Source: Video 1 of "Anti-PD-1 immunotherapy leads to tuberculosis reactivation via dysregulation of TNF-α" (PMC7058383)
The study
The authors embed human peripheral blood mononuclear cells (PBMC), infected with Mycobacterium tuberculosis (Mtb), in an alginate-collagen matrix. They use this model, with patient samples, to ask what the immune checkpoint receptor PD-1 does in tuberculosis.

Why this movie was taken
It is part of the basic description of the model, before any PD-1 treatment. PBMC with UV-killed Mtb H37Rv (killed so imaging could be done outside the high-containment laboratory) were plated in matrix in a chamber slide at 37°C and 5% CO2. Single greyscale panel; no stain or fluorescent marker is mentioned, so cell types are not labelled. The caption calls the central cluster macrophages infected with UV-killed Mtb. Z-stacks 200 µm high were taken at one position every 30 min for 48 h, starting after encapsulation; the related figure uses a Z projection, but whether every movie frame is a projection is not stated. No clock or scale bar is visible in the frames supplied.

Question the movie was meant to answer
How do the cells in the matrix move and arrange themselves relative to the central cluster over 48 h?

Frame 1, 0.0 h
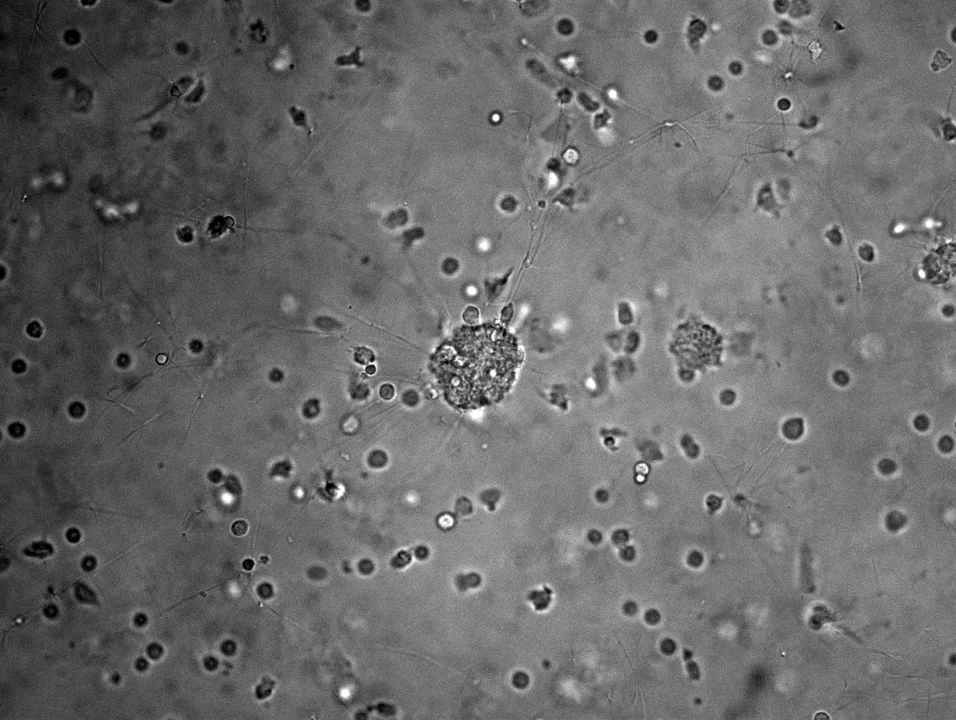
This culture rebuilds the early steps of a tuberculosis granuloma. Human blood mononuclear cells, mainly lymphocytes with some monocytes, share an alginate-collagen matrix with killed Mtb. From other work, monocytes and macrophages engulf the bacteria and sense their lipids and lipoproteins through receptors such as TLR2, then release cytokines and chemokines that draw in other leukocytes. Collagen gives those cells fibres to grip and crawl along. Because the bacteria are dead, growth and active secretion cannot drive what follows; the cells can still respond to bacterial material, but also to the matrix and to culture itself, since in a related microsphere model cells aggregated more with live Mtb than without it (PMC5238961). The movie asks whether surrounding cells migrate, join or leave the central macrophage cluster over 48 h.

At the start, aggregation has already begun: the central cluster is compact and coarsely granular, with a few separate cells at its edge. A smaller aggregate about half as wide lies nearby, and a third is cut by the field edge. They probably formed before or during encapsulation. Most other cells are single, small and round, probably resting lymphocytes; fewer are irregular or elongated, suggesting adhesion or polarisation, perhaps by monocytes. Fine strands radiate from the cluster and run between distant cells. They could be collagen bundles tightened by cell traction, or long cell processes; without labels, I cannot tell. One still frame cannot show recruitment.

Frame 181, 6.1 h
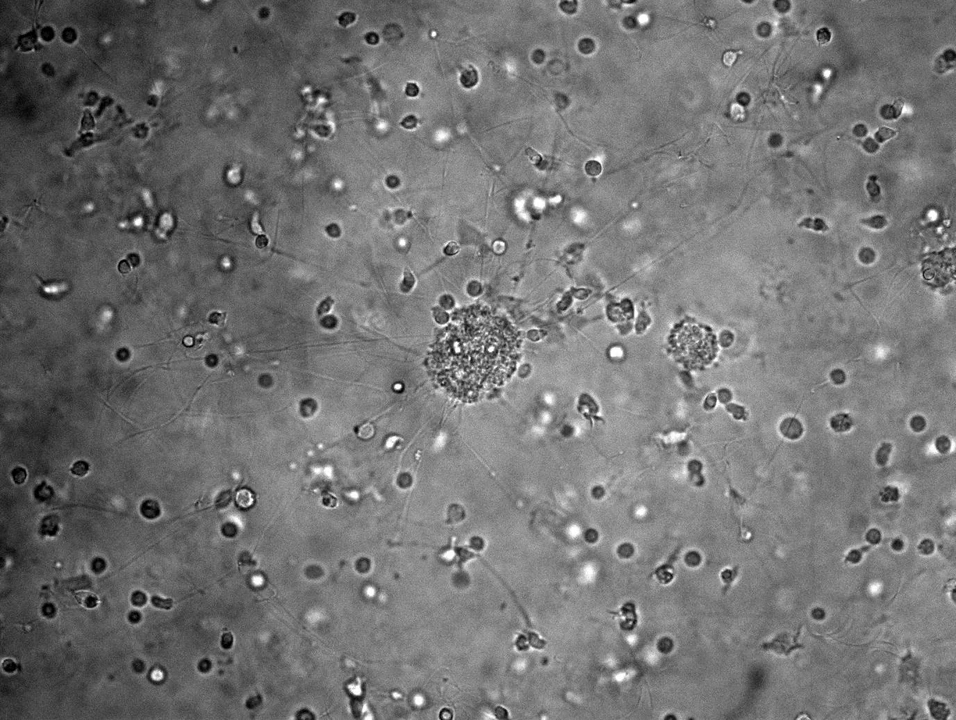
The culture now behaves as two populations: motile leukocytes that patrol the matrix and quieter cells that barely move. Several round cells, including a large one beyond the smaller aggregate, hold nearly the same place for six hours, whereas irregular and elongated cells change position and shape between observations, as expected of polarised cells crawling by actin-driven protrusion. Without labels, I cannot say which are T cells or monocytes.

The central cluster stays put and coherent, with at most slight enlargement. Different cells appear at its rim over time, and several now lie between it and the smaller aggregate. This fits repeated brief contacts, perhaps biased by chemokines, but does not yet show net recruitment; cells move too far between images to trace most paths.

More straight strands now radiate from the cluster. Macrophage traction probably aligns collagen into these tracks, although long cell processes or a focus shift could contribute.

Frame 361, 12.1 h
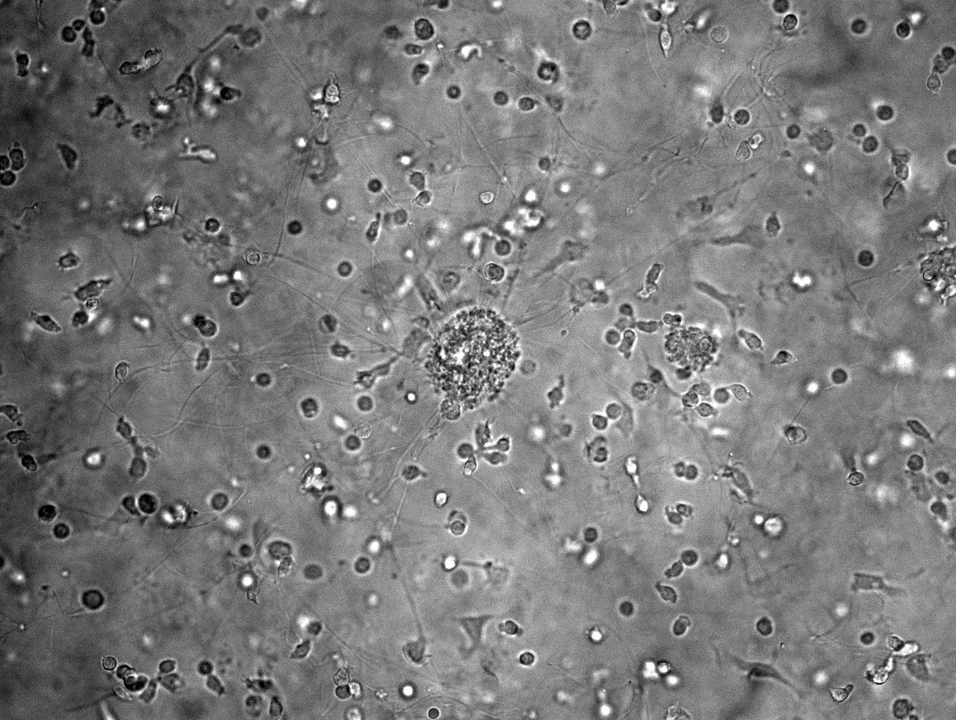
Leukocytes are now gathering around the smaller aggregate, the first lasting sign of local recruitment. Only two or three cells touched it until about 8 h. From 9 to 10 h a looser cuff of round and polarised cells builds up, mostly on its underside, and it persists to 12 h although its members keep changing position. Chemokines from stimulated macrophages could bias this crawling; adhesion that slows passing cells could also contribute. The central cluster attracts only a brief visit: polarised cells attach along its left and lower margin at about 9.5–11 h, and one round cell remains at that edge by 12 h. It gains no lasting cuff and its core keeps its width, so early contacts there are mostly reversible.

From about 8–9 h, large flattened, spindle-shaped or triangular cells become more common. These are probably monocytes spreading as they differentiate into macrophages, although cells entering the focal plane could add to the count.

Several strands stay put while cells come and go, favouring matrix fibres over cell processes. The large round cell, contacted by a motile cell at 10 h, is replaced at its site by a smaller irregular cell at 12 h; its fate is unclear.

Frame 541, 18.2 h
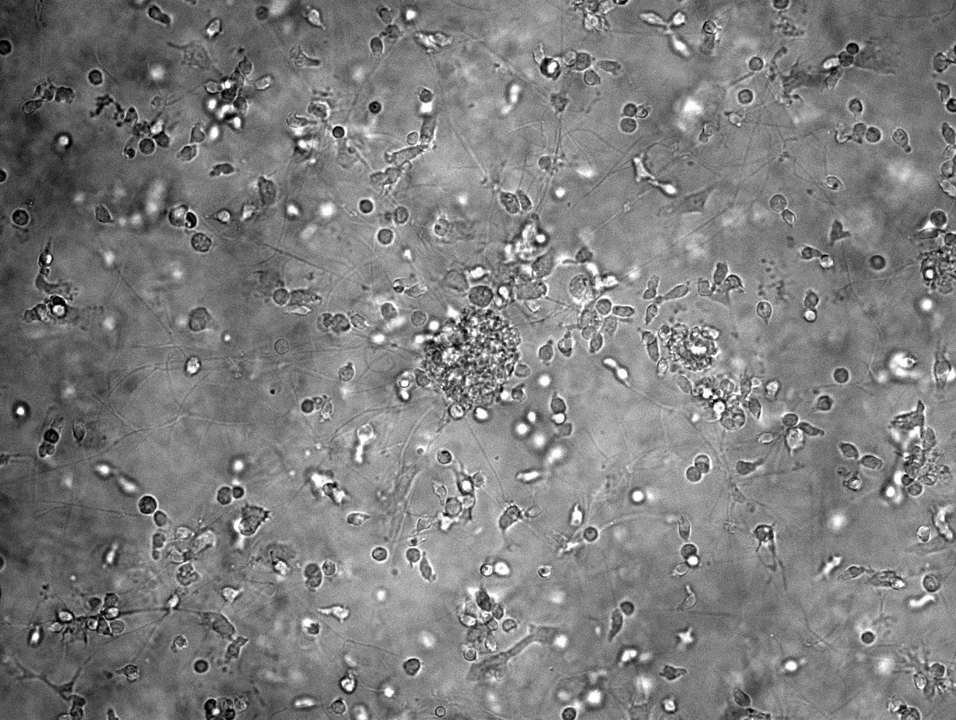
Recruitment now reaches the central cluster, but on one side. Cells begin collecting near its upper right margin around 14 h, and by 16–18 h round, elongated and spread cells form a loose group extending toward the smaller aggregate. Individual members keep changing while the group persists, so cells probably arrive faster than they leave. Chemokines from both aggregates could overlap here, with fibres guiding cells and integrin adhesion slowing them. The dense core keeps its size, so newcomers are accumulating outside it rather than visibly merging.

Beneath the smaller aggregate, the cuff has already tightened into a compact knot by 13–14 h. The knot persists to 18 h, sometimes pressed against the aggregate and sometimes set slightly apart, while its outline keeps changing; it could be a new cluster or an outgrowth of the old one.

Small multicellular groups also appear far from both aggregates, and more cells are polarised, suggesting culture-wide activation and cell–cell adhesion. Resting lymphocytes usually need about a day or more before first dividing, so migration explains this better than proliferation, though cells entering focus may contribute.

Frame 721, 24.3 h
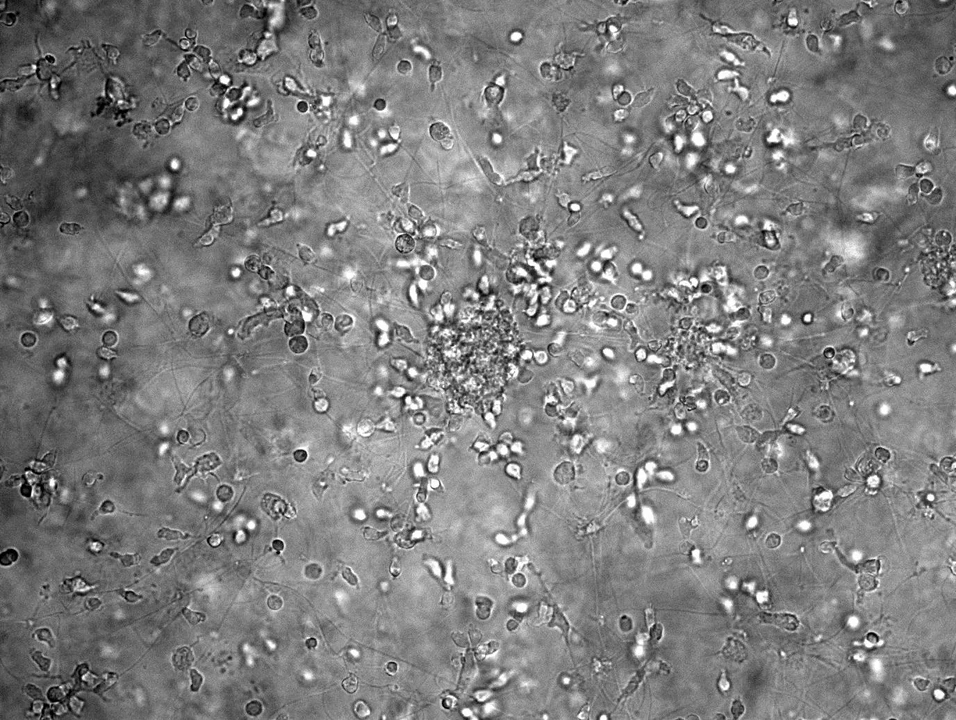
Recruitment has spread from one side of the central cluster to most of its margin, while the smaller aggregate is becoming crowded in its own right. From about 21 h, cells build up along the cluster's left and lower edges too, while a granular clump thickens at its upper right. Cell cover right around the core rises faster than cover in distant matrix, which favours local accumulation over a general increase. The dense core barely enlarges, so newcomers still form a shell around it, and the gap between the two aggregates is little fuller than the matrix elsewhere.

The smaller aggregate changes more. Compact at 19 h, it loses its sharp outline over 20–23 h as cells crowd in and is now a broad, loose mass. A rosette of polarised cells beside it at 19 h is followed at 20 h by a group against its flank, so small groups may dock together. Infiltrating cells probably loosen its contacts, although death of core cells or a focus shift could also blur it.

The knot beneath it did not persist separately, so my "new cluster" suggestion looks unlikely. Chemokines from newly arrived, activated cells may be amplifying recruitment. Many new cells lie out of focus, so crowding extends in depth but counts are uncertain.

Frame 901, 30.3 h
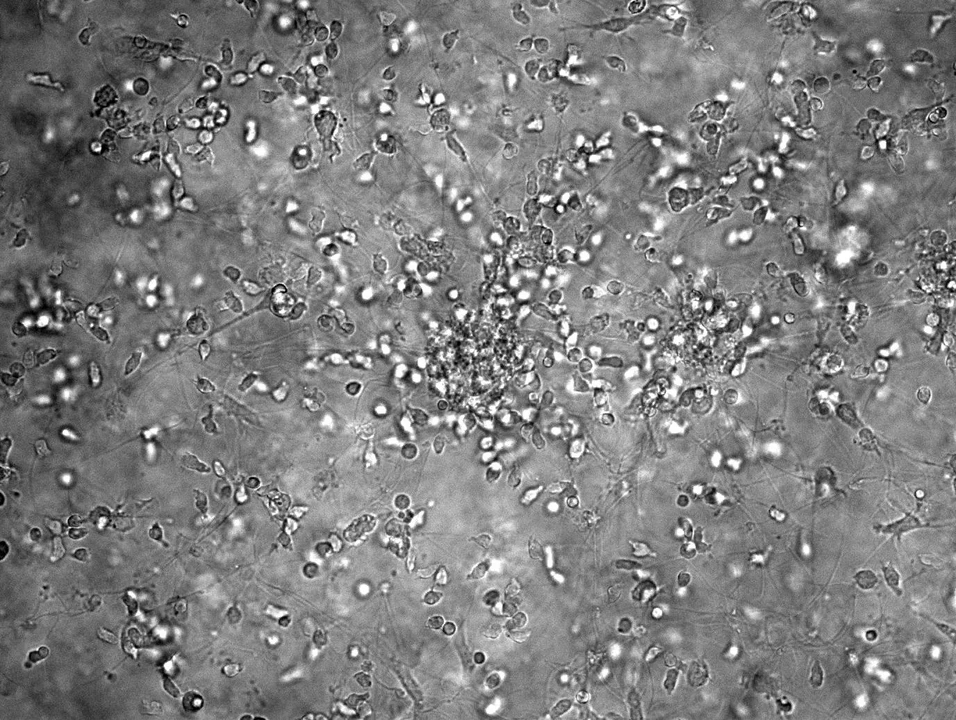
Recruited cells now pack tightly against the central aggregate. Leukocytes crowd the left and lower margins at 25–26 h, and by 29 h they form a nearly continuous shell several cells deep. The granular clump at the upper right loosens, lies apart at 28 h, then is joined to the core by a column of cells at 29–30 h. Integrin-based adhesion probably holds this bridge, while continued chemokine release supplies new cells. The core keeps roughly its size, so true incorporation is unproven.

The smaller aggregate regains a denser granular centre from about 27 h, so its earlier blurring probably reflected rearrangement or focus rather than lasting breakup. More cells also fill the gap between the aggregates, but the cores stay distinct. Beyond the smaller aggregate, a small granular group holds its site throughout, so retention is not limited to the two main aggregates.

Far to the upper left, cells are clearing a dark clump of branched particles that had lain still for hours. One arm gives way to a large granular cell by 28 h, the other to a dark, granular round cell by 30 h. Macrophages have probably engulfed it; whether it is bacteria or cell debris is unknown.

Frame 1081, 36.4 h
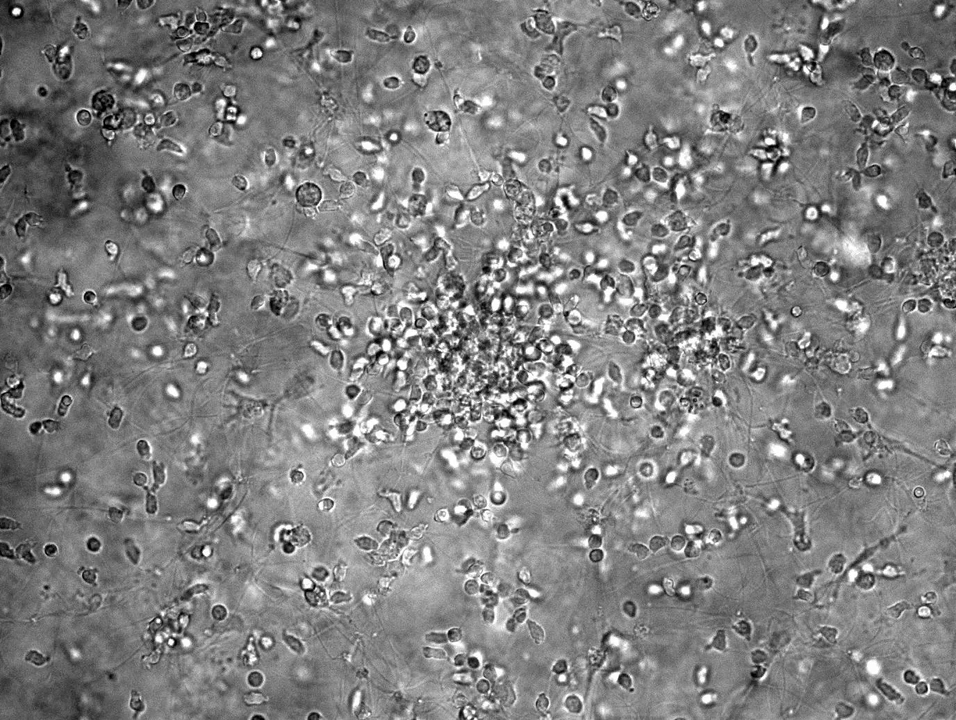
The central aggregate is now growing: recruited leukocytes pack into one continuous mass with it instead of remaining a separate shell. The bridging column thickens and joins the core at 31–32 h, stretching the aggregate upward. Cells then fill in its flanks, and by 33–34 h the mass is broad and rounded, roughly twice as wide as the earlier core. At 36 h many distinct round cells crowd over and around the granular centre, so newcomers have been added without visibly fusing. Integrin and other cell–cell adhesions probably retain them while chemokines sustain arrival. Early lymphocyte division becomes plausible by this time, but I see no clear divisions.

A granular stalk of larger cells persists at the upper margin, perhaps macrophages anchored to matrix fibres. The smaller aggregate also stays densely populated; cells enter the gap, yet the two remain distinct. Many distant rosettes still form and loosen within hours, but the two large granular cells at the upper-left particle site stay together, with few leukocytes around them yet. A large round cell above the cluster holds its place throughout while smaller cells repeatedly touch it; a single dark speck at 31–32 h has become several inclusions by 36 h, consistent with a macrophage taking up material.

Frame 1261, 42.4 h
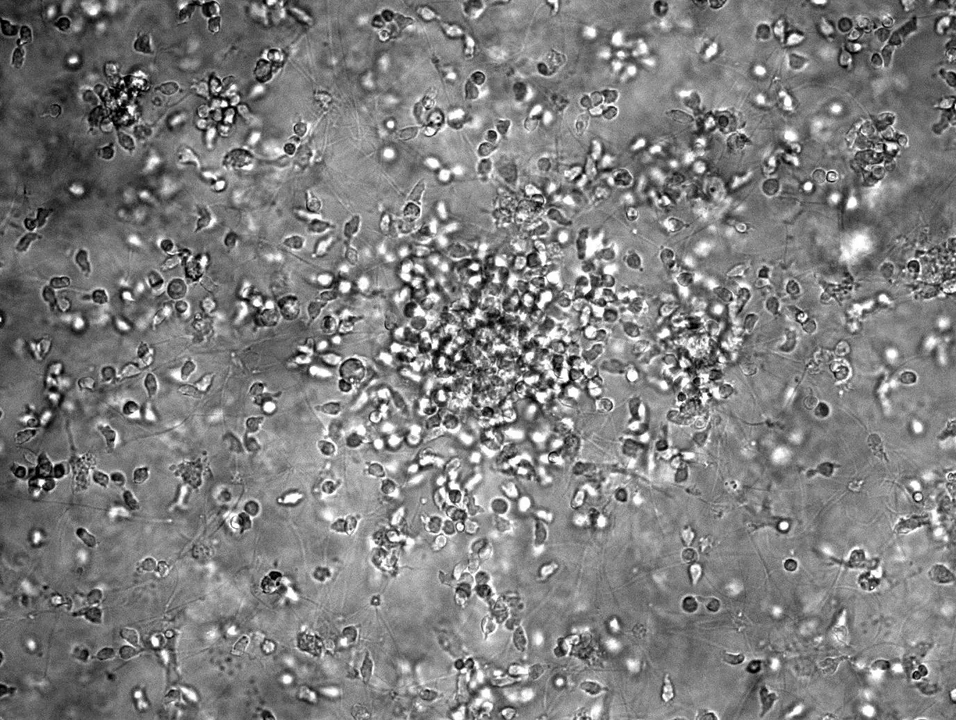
The central aggregate keeps broadening. Round leukocytes pack its flanks into a broad, nearly continuous disc by 39–41 h and increasingly hide the granular centre, and the zone beyond the dense shell fills at least as fast as in the previous six hours. A looser fringe spreads below, so arrivals probably still exceed departures. Cells bridge the gap to the smaller aggregate at about 39–40 h, but the gap is partly clear again by 42 h. The two share traffic while their granular centres stay apart, probably because each retains its own cells through adhesion and local chemokines.

A satellite cluster is also maturing. At the far upper left, leukocytes converge on the two large granular cells and form a dense, dark knot by about 38 h, which persists beside an older bright group. Macrophages loaded with particles probably anchor this site and attract lymphocytes.

The large round cell above the cluster still holds its place at 42 h, now with several dark inclusions and smaller cells pressed against it, as expected of a settled macrophage. A second, more mobile large round cell reaches the left margin from above by 42 h; its identity is uncertain. Paired round cells could be recent divisions or simple contacts.

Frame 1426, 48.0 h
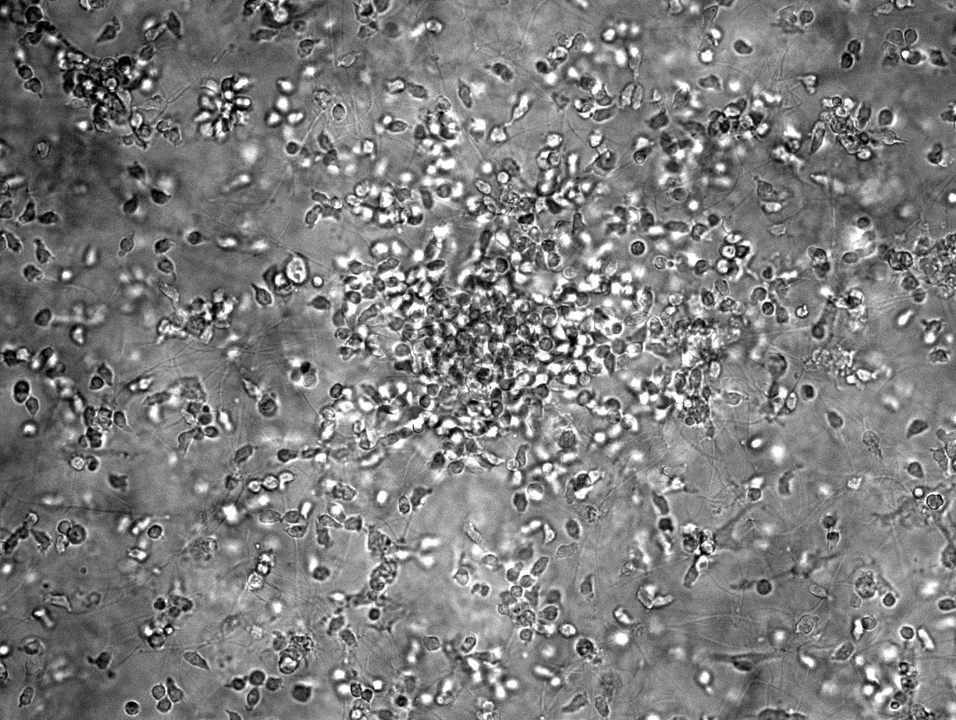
The central aggregate and its smaller neighbour now share an almost continuous field of leukocytes; only their granular centres remain separate. Cells bridge the gap at 45–46 h, leave it patchy by 47.5 h, then refill it at 48.0 h, while the smaller aggregate stays populated with no clear net change. Cells may be passing between the two, though focus could contribute.

Recruitment has also become lopsided. Leukocytes gather around the granular stalk and along the upper margin, whereas the fringe below thins, leaving open matrix by 48 h. The mass is therefore rearranging more than steadily growing: its upward reach increases while cover around the core levels off, probably through shifting chemokine gradients and reversible adhesion.

The upper-left satellite persists, but a cluster near the left edge at 47 h disperses within an hour, so retention differs strongly between sites. Over 48 h, motile cells built lasting aggregates from constantly exchanging members; migration probably dominated, although late division remains possible.

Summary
Leukocytes crawling through the matrix turned small granular aggregates, already present at 0 h, into large, crowded clusters. At first most surrounding cells were single and round. By 12.1 h more were elongated or spread, consistent with activation and, in monocytes, early macrophage differentiation. A cuff formed around the smaller aggregate at 9–12 h, and cells collected on one side of the central aggregate at 14–18 h. By 24.3 h they lined most of its margin. By 33–36 h they had packed into a mass about twice as wide as the core. It broadened further until about 42 h, then mainly shifted upward and linked loosely with its neighbour. Elsewhere, cells probably engulfed a particle clump, and leukocytes later gathered around the granular cells left there.

From other work, macrophages sensing mycobacterial lipids and lipoproteins release chemokines, and integrins retain arriving cells; both probably act here, though neither was measured. Mycobacteria-coated beads can induce granulomas in blood-cell cultures (PMC8909410), so live bacteria need not be required, but without a culture lacking Mtb I cannot attribute the clustering to it.

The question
The movie answers this partly. Cells moved throughout the matrix and progressively accumulated around the central cluster: it was almost bare at 0.0 and 12.1 h, bordered by recruited cells at 24.3 h, and buried in a wider mass of distinct cells at 36.4 and 48.0 h. Accumulation was asymmetric, membership kept changing, and satellite groups formed elsewhere, so the central cluster was not the only gathering point.

Directed migration remains unproven. Cells travel too far in 30 min to follow most paths, and cell types are unlabelled. Cell cover at least doubled in distant matrix too, so settling, focus or late division may contribute. Yet the zone about one core diameter from the cluster's centre began no fuller than distant matrix and ended about twice as full, so local accumulation outpaced the general rise.

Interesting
1. Granular aggregates seem to recruit unequally. The one at the far right edge gained only a modest cuff by 48.0 h, unlike the central one. Aggregate size, macrophage state or bacterial load might set recruitment. Confidence is low, because the field edge cuts it off. Labelled Mtb, macrophage markers and chemokine blockade across many aggregates would test this.

2. The upper-left satellite shows a possible seeding sequence. A dark particle clump, clear by 8 h and unchanged for over 12 h, was contacted by cells from about 22 h and replaced by two large granular cells by 28–30 h; leukocytes surrounded them from about 38 h. Uptake by macrophages may have triggered recruitment. The order is clear; the clump's identity and the cause are not. Labelled Mtb with CD14 and CD3 would test this.

3. Fine strands became more extensive after 0 h, and some stayed put while cells came and went. Cells may align collagen into tracks that guide later arrivals. Confidence is moderate to low, since cell processes look similar. Collagen second-harmonic imaging, a membrane dye and myosin inhibition would separate these.

